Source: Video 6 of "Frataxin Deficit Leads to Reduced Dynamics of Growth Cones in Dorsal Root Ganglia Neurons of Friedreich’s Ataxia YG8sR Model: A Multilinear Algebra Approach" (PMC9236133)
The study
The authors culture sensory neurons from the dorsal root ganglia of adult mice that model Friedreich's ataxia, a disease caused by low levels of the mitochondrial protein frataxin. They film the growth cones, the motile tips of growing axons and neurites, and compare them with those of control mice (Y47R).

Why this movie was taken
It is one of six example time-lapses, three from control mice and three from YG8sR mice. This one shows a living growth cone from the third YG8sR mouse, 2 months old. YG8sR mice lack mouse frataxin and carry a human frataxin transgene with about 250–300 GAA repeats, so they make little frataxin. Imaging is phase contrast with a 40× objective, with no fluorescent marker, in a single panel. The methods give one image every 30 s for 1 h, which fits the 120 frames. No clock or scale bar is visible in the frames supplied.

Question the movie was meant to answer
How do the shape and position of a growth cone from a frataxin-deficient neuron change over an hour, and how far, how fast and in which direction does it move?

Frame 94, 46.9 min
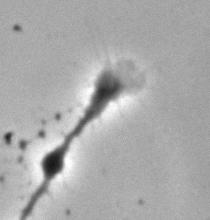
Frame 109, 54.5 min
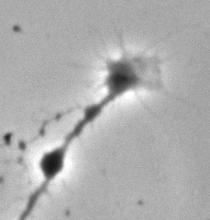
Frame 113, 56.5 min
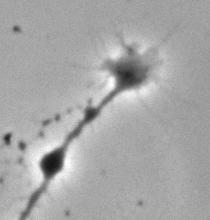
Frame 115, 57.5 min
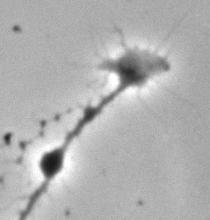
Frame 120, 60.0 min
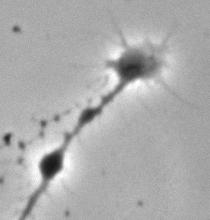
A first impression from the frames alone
Material appears to pass from one bead of the abandoned thread to the next, long after the cone has left. Seen: through 52.9 min the bead nearer the old swelling is large and dense and the next one is small and pale. At 54.5 min the dense bead is stretched toward its neighbour as a short bridge. By 56.5-57.5 min the neighbour is the large dense bead and only a small pale one remains at the first site. The two sites barely move; their sizes swap. Inference: the beads are still joined by a membrane tube that lets contents or membrane flow between them, as in tension-driven pearling. They would then be neither debris nor sealed fragments. The apparent break-up at 56.5 min may be this transfer. A bead sliding along the thread, or a residual active process, are alternatives. The notes do not describe it.

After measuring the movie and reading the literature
Material seems to shift between thread beads
On one beaded thread left beside a crawling nerve tip, one bead faded as its neighbour darkened within a few minutes while both stayed in place, which suggests, without proving, that material can still pass along the thread.

First, the limits. This is one exchange, on one thread, in one of six movies. The decisive tests (a dye, bleaching of one bead, faster imaging) cannot be run on this film, and the one that can, mass balance, is only approximate.

As the growth cone advances it leaves a thin beaded thread on its left flank, drawn from the cone's edge between about 18 and 35 min, as retraction fibres are. Twenty minutes later bead B is large and dark and bead C small and pale. At 54.5 min B is stretched toward C, and by 55-55.5 min C is the darker one. Against a fixed debris grain, B falls from 18.6±1.0 to 10.3±1.1 and C rises from 7.1±1.0 to 18.8±0.6, while the next bead, D, does not change. Both sites stay put, and no other bead scanned has as large a step. The lasting swap is therefore real; drift, brightness or focus would not reverse two neighbours beside stable ones.

That the swap is a transfer is an inference, and some measurements weigh against it. B begins to fade before C rises, their sum dips from 28.8 to 23.1 and ends about 3 units above its baseline, and frame-to-frame changes do not anticorrelate. The gap between them fills most at 54.5 min, but the other gaps darken a little in that frame too, so part of the bridge may be blur or a chain-wide change. I put passage of material at 0.75: flow or a mobile swelling 0.45, a compact particle 0.30. Two unrelated shape changes remain possible (0.15). Simple pressure drainage fits poorly, because the larger bead lost to the smaller. Whether the thread still joins the living neurite cannot be read through the halo.

An earlier stretch of C toward D, at 38-41 min, fails mass balance and is not counted. No swap was seen in the other five movies. In Video 4 a bead slides along a fibre attached to the neurite, a different event. The remaining four show no comparable thread in sampled frames, so nothing follows about frataxin.

The paper does not report it in the passages read or in any of its five figures. The nearest work opened, PMC9950420, already describes puncta that move and merge along retraction fibres, and swellings that move along membrane tubes. What is left is a modest, unlabelled single example in a neuron: known behaviour in a new place, awaiting a dye test.

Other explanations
1) A compact particle (organelle or vesicle cluster) moves B to C, leaving pale knots: 0.30. For: a parcel of about 8-12 units leaves one site and appears at the other. Against: B fades over f105-108 before the jump and f109 shows a stretched shape; but 30 s sampling and a 2.6 px spot width cannot exclude it. It also needs a passable thread. 2) Two local shape changes (spreading, rounding or contraction) without transfer: 0.15. For: B fades before C rises, B+C dips then overshoots, frame-to-frame changes do not anticorrelate. Against: opposite sustained steps of similar size in adjacent beads, D unchanged, B's peak leans toward C at f109. 3) Whole-bead sliding: 0.05; both peaks remain and a B residue stays. 4) Focus, blur, compression or halo artefact: 0.05. A blur at f109 could produce the bridge-like look, since other gaps rise too, but not the lasting swap over f110-120 beside stable debris and D. Probabilities are judgements, not measurements.

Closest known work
Nearest, opened in passages: PMC9950420. Same: small puncta move along retraction fibres and coalesce into swellings in live migrating cells; in pulled membrane tubes a tension jump causes pearling and the swellings can move along the tube. Differs: fluorescent, not neuronal; no size swap between two fixed beads in the passages read. Left as new: one label-free example on a growth cone's thread, with larger-to-smaller direction and fixed sites. PMC7617726, passages opened: review; after breakage, retraction fibres pearl into connected spheres of 50-250 nm; no exchange in passages read. PMC11081009: keyword read returned no match, only its opening seen. PMC11706780: abstract only, nanopearled axons. PMC6334941: abstract only, theory of solid bodies moving along membrane tethers, relevant to the particle rival. No growth-cone case found in the searches, which cover only titles and abstracts of open papers.

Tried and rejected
Focus or illumination change as cause of the lasting swap: rejected by stable debris and D. Sliding of a whole bead: rejected by fixed peaks; a similar kymograph does show sliding in Video 4, so sliding could have been detected. A to B relay (f55-66): A falls and B rises, but B is emerging from a receding halo, so no balance can be claimed. C to D (f76-83): stretch seen, balance fails. Clean one-frame bridge unique to B-C: not upheld, since other gaps also rise at f109 and B-C stays raised. Exact conservation: not upheld. A as source of C's excess: timing is too late. Genotype specificity: not testable with one thread.

